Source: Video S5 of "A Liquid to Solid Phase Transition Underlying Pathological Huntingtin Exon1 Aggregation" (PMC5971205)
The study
The authors use fluorescence microscopy and electron tomography to study the structure and material properties of assemblies made by huntingtin exon1, the polyglutamine-containing fragment involved in Huntington's disease, in mammalian cells, in yeast and with purified protein.

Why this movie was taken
It belongs to the purified-protein experiments; there are no cells in it. The protein is 25QP-GFP: huntingtin exon1 with 25 glutamines (below the disease length) and its proline-rich region, fused to eGFP, made in E. coli and purified. It was mixed with dextran (10% final), a crowding agent that mimics the crowded cell interior, to induce micron-sized assemblies. Imaging is time-lapse TIRF microscopy on a custom-built microscope. There is one greyscale panel; brightness reports GFP fluorescence, so bright areas are rich in the protein. The frames are very small (28 by 28 pixels). No clock or scale bar is visible in the first and last frames, and the frame interval is not stated for this movie.

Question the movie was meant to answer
How do the assemblies behave over time, in number, size, shape and position?

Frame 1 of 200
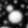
Huntingtin exon1 carrying 25 glutamines, fused to GFP, has already separated into protein-rich assemblies and a dilute surrounding solution. Each molecule has a short N-terminal segment, the polyglutamine tract, a proline-rich region and the GFP tag, and many weak contacts between such molecules can hold a condensed phase together. The tag probably helps: in other work the 25-glutamine fragment condensed under crowding when fused to RFP but not when untagged (PMC10825056). Dextran takes up volume and so favours these contacts. With no cells, chaperones or energy supply here, whatever follows must come from the tagged protein, the crowder and the glass surface.

The assemblies vary widely in size: one large, nearly round body, a smaller round one about half as wide beside it, several small, dim ones scattered around, and two sizeable ones cut off by the edge of the field. The rounded outlines suggest that surface tension is shaping a liquid, but at this resolution a compact solid could also look round. The dim assemblies need not hold less concentrated protein, because blur and the shallow TIRF excitation both weaken the signal from small or raised objects.

The large pair is the natural test. Liquid droplets that touch should merge and relax into one sphere, whereas solids should stick as a doublet. Faint GFP signal fills the narrow gap between them, but optical blur could produce this, so contact is not established. Small assemblies could also shrink while larger ones grow, by exchanging protein through solution.

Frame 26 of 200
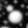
The assemblies have not visibly rearranged: the large body and its neighbour remain two separate round bodies, and the small ones around them neither vanish nor grow beyond frame-to-frame flicker. Protein exchange through solution is therefore causing no detectable coarsening yet, although molecules could still be swapping in balance without changing any assembly's size.

Even the smallest assemblies, which should jitter most if free, keep their places. They are probably stuck to the glass, with viscous dextran slowing any remaining motion. Pinning could also keep the large pair apart, so their failure to merge does not yet show that they are solid. If they do touch, a very viscous or gelled interior, or a resistant surface, could block fusion. Without the frame interval, slow fusion also remains possible.

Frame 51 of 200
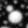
The assemblies again show no visible change: the large body and its neighbour stay separate and round, and the small ones keep their number and places. The pair's brief dimming recurs about every five frames, and the small assemblies dim with it, so it comes from illumination or recording and not from protein leaving the pair.

The persistence of the pair is becoming more informative. If a fluid bridge joined them, surface tension would widen it, and the higher internal pressure of the smaller body would drive its protein into the larger one. The faint junction does not widen and the smaller body does not shrink, so either no bridge exists or the material flows too slowly to respond over this interval. The steady small assemblies likewise give no sign of feeding larger ones through solution. Stable size and position fit solid-like assemblies, but pinned, separate liquid droplets could look the same, and nothing here measures whether molecules move inside.

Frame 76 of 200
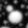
The assemblies remain unchanged: the large body and its smaller neighbour are still separate and round, and the small ones keep their number, places and approximate size. The faint GFP signal between the pair comes and goes only within frame-to-frame flicker, so it shows no protein bridge forming. The shifting bright patches inside the large body are no larger than that flicker and cannot be read as internal flow.

The lack of net growth or dissolution suggests that condensation is now close to balance, with about as much protein leaving each assembly as joining it, or with very little exchange at all. Slow growth of the large body could still escape detection at this resolution. The pair may simply not be touching, or a thin layer of dextran solution between them may be draining slowly. Liquid and solid interiors therefore both remain possible.

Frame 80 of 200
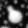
The two assemblies are now fusing, so their protein can flow. A bright neck replaces the gap within a single frame step, from 76 to 77, and then widens while the smaller body narrows and dims into a blunt protrusion. The large body bulges toward it, so the pair now has a pear-shaped outline.

Once the interfaces joined, surface tension would widen the sharply curved neck, and the smaller body's higher internal pressure would drive its protein into the larger one. A rigid doublet would have kept its notch and both round outlines. The far end of the smaller body has already drawn in by about a sixth of that body's width, so adhesion to the glass does not hold it firmly, while the far side of the large body stays in place.

Flow began at once after the long wait, so what delayed fusion was probably a barrier between the two bodies and not a stiff interior. A solid interior, left open earlier, is now unlikely for these two. A thin layer of dextran solution may finally have ruptured, or a resistant surface layer may have given way. The small assemblies stay put, so the change is local.

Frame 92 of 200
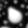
The fused assembly keeps relaxing toward a rounder shape, now more gradually than when the neck formed. The concave flanks of the neck fill in first, leaving nearly straight sides, and the blunt protrusion becomes a broad, tapering tip. This order fits surface tension: pressure is lowest where the surface curves inward, so protein flows there and smooths the outline.

The tip withdraws toward the large body by a further fifth or so of the smaller body's original width, at less than half its earlier rate. The slowing is expected, because the driving force falls as curvature evens out, and friction on the glass may add to it. TIRF shows mainly the base of the assembly, so its upper part could be rounder than this footprint. The far side of the large body barely moves, so the visible reshaping is concentrated at the junction.

The tip looks brighter by the end, probably because it is broader or thicker near the glass, although flicker contributes. The rest of the fused body has dimmed slightly, by about 2% at its centre and 5% toward the far side, while the surrounding small assemblies stay steady. Bleaching of the whole field is therefore unlikely; the base may be lifting slightly as the assembly takes up a new shape.

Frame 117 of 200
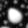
The fused assembly is still flowing toward a rounder shape, and its outline has gone from a teardrop to a blunt egg. The tip left by the smaller body withdraws gradually and broadens, while the nearly straight flanks bow outward, so the footprint's length falls from about 1.3 to 1.2 times its width. High pressure under the sharply curved tip probably pushes protein back into the flatter shoulders, so the surface area falls without the assembly needing to gain protein.

The tip's edge on the glass keeps moving, though friction there may slow it. The opposite side stays almost in place, so the rounding remains one-sided, perhaps because that edge is more strongly attached or already near its relaxed curvature.

The interior has not set into a rigid form over this interval. Relaxation is much slower than the neck's opening, as expected for a viscous liquid nearing a round shape, but partial elasticity is not excluded. The slight dimming of the main body levels off, and the small assemblies neither move nor join.

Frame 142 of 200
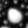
The fused assembly is still rounding, but its relaxation has nearly stalled. The end left by the smaller body becomes slightly broader and blunter and draws in only a little, and the opposite end of the large body holds its place. A flattened flank remains on each side of the blunt end; one bows out slightly, the other hardly changes. With curvature now more even, surface tension has little pressure difference left to drive flow, so a viscous liquid should slow in this way.

The remaining asymmetry could also mean that the contact line is pinned on the glass, or that the protein network has some elasticity. A footprint alone cannot separate these.

GFP stays brighter toward the former smaller body than at the far side. The large body already had this gradient before the two joined, so it more likely reflects closer contact with the glass or uneven excitation than unfinished mixing. The small assemblies persist in place, with no visible sign that they feed the large one.

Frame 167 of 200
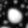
The fused assembly has almost finished reshaping. Over this interval its protein makes only a slight further adjustment: the end left by the smaller body becomes a little broader and more evenly curved, and the slight flattening of its straighter side softens. These shifts are visible only when frames are averaged, and most come early in the interval, but they continue the earlier trend, so some protein was probably still flowing.

The opposite flank stays flattened and the footprint remains a blunt, asymmetric egg. Viscous relaxation alone should eventually remove this asymmetry, so its persistence makes a pinned edge on the glass, or some elasticity, somewhat more likely, though very slow flow could still finish the job.

GFP remains brighter toward the former smaller body, in the same direction as across the large body before fusion, so uneven glass contact or excitation still explains it better than incomplete mixing. The small assemblies keep their number and places, again showing no detectable coarsening through solution.

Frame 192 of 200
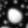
The fused assembly has stopped reshaping within the limits of this movie: its footprint remains a blunt, slightly asymmetric egg, about 1.16 times as long as wide, and its edges shift only within frame-to-frame flicker.

The flattened flanks persist. After the neck opened, elongation decayed with a time constant of about 20 frames, so unhindered flow at that rate should by now have removed it. Surface tension is therefore probably balanced by pinning of the edge on the glass, by some elasticity in the protein network, or by both; flow that has become much slower would look the same. This arrest does not undo the earlier evidence of fluidity, because the protein flowed when the two bodies joined, but whether it has since stiffened cannot be read from shape alone.

GFP stays brighter toward the former smaller body, which fits a lasting difference in glass contact or excitation better than unfinished mixing. The small assemblies keep their places and number, so the fusion remains the only clear coarsening event.

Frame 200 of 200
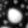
The fused assembly ends the movie without further visible reshaping: it keeps its blunt, slightly asymmetric egg-shaped footprint and flattened flanks. The brief dimming is the same flicker that recurs throughout, so it marks no loss of protein. The small assemblies keep their places and number.

Over the whole movie, GFP-tagged huntingtin exon1 with 25 glutamines behaved as a viscous liquid at least when the two bodies joined: they merged into one and lost their separate outlines, with fast neck opening followed by slow rounding. Without cellular machinery or an energy supply, surface tension is the likely driver. The incomplete rounding leaves glass pinning, partial elasticity and late stiffening unresolved. Photobleaching part of the assembly and watching for GFP recovery would test whether its molecules still move.

No fibres or spikes grow here, but liquidity at this tract length need not last. In another movie of the same study, droplets of this protein empty into fibrous rings and spikes within about 30 minutes. In other work, RFP-tagged exon1 with 25 glutamines also turns from liquid to fibrils, and 39 glutamines do so faster (PMC10825056). This movie says nothing directly about disease-length protein.

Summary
Huntingtin exon1 with 25 glutamines, fused to GFP and crowded by dextran, separates into protein-rich assemblies, probably held together by many weak contacts. The tag may contribute: untagged 25-glutamine exon1 did not condense under crowding in other work, whereas an RFP fusion did (PMC10825056). The frame interval is unknown, so times are frame numbers.

From frame 1 to 76, a large round assembly and a neighbour about half as wide stayed distinct, and the small assemblies kept their places, probably stuck to the glass. At frame 77 a neck joined the pair and began to widen. By frame 92 protein had filled the notch, leaving a teardrop-shaped footprint. This relaxed to a blunt egg by frame 117 and changed little after 142. From about 168 to 200 no further reshaping was detectable.

Surface tension probably drove the flow, strongly at the curved neck and weakly once curvature evened out. No cellular machinery was present to do this work. The fused assembly stays dimmer on the side away from the junction, as the large body already was from frame 1, so this is unlikely to reflect incomplete mixing of the two bodies. After fusion its centre and far side dimmed by a further 4 to 8% while its neighbours held steady, perhaps because its base shifted on the glass.

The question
The movie answers this partly. Number falls by one when two assemblies fuse (frames 76 to 77). The fused assembly changes from a pear to a teardrop and then a blunt egg (80 to 142), ending larger than either parent, as merging predicts. The small assemblies show no detectable change in number, size or place (1 to 200). Fusion and rounding clearly show that these two assemblies could flow like a viscous liquid. Rounding remains incomplete, with the footprint about 1.16 times as long as wide, so full relaxation is not shown. One event in a tiny field cannot give a fusion rate or viscosity, nor show that every assembly is liquid.

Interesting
1. The pair waited at least 76 frames with no detectable approach, then joined within one frame step. A thin layer of dextran solution may have drained and ruptured, or a surface layer resisted fusion. The delay is certain; its cause is a guess. Bringing droplets together with optical tweezers at several dextran concentrations would test this.

2. Rounding decayed with a time constant of about 20 frames, then stopped while the flanks beside the blunt end were still flattened. Unhindered flow at that rate should have finished, so the edge may be pinned to the glass, or the protein network may be partly elastic or stiffening with age. Ageing is plausible, because droplets of this protein turn fibrous within about 30 minutes in another movie of the study, but no fibres appear here. I am confident of the arrest, not its cause. Comparing passivated glass with suspended droplets, and photobleaching young and old assemblies, would separate these.

3. Small assemblies persisted beside a much larger one without visibly shrinking. Exchange through solution may be slow, or surface tension too low to drive coarsening noticeably. I am moderately sure, because blur hides small size changes. Bleaching whole small assemblies would measure exchange, and longer imaging with a known interval would reveal slow coarsening.

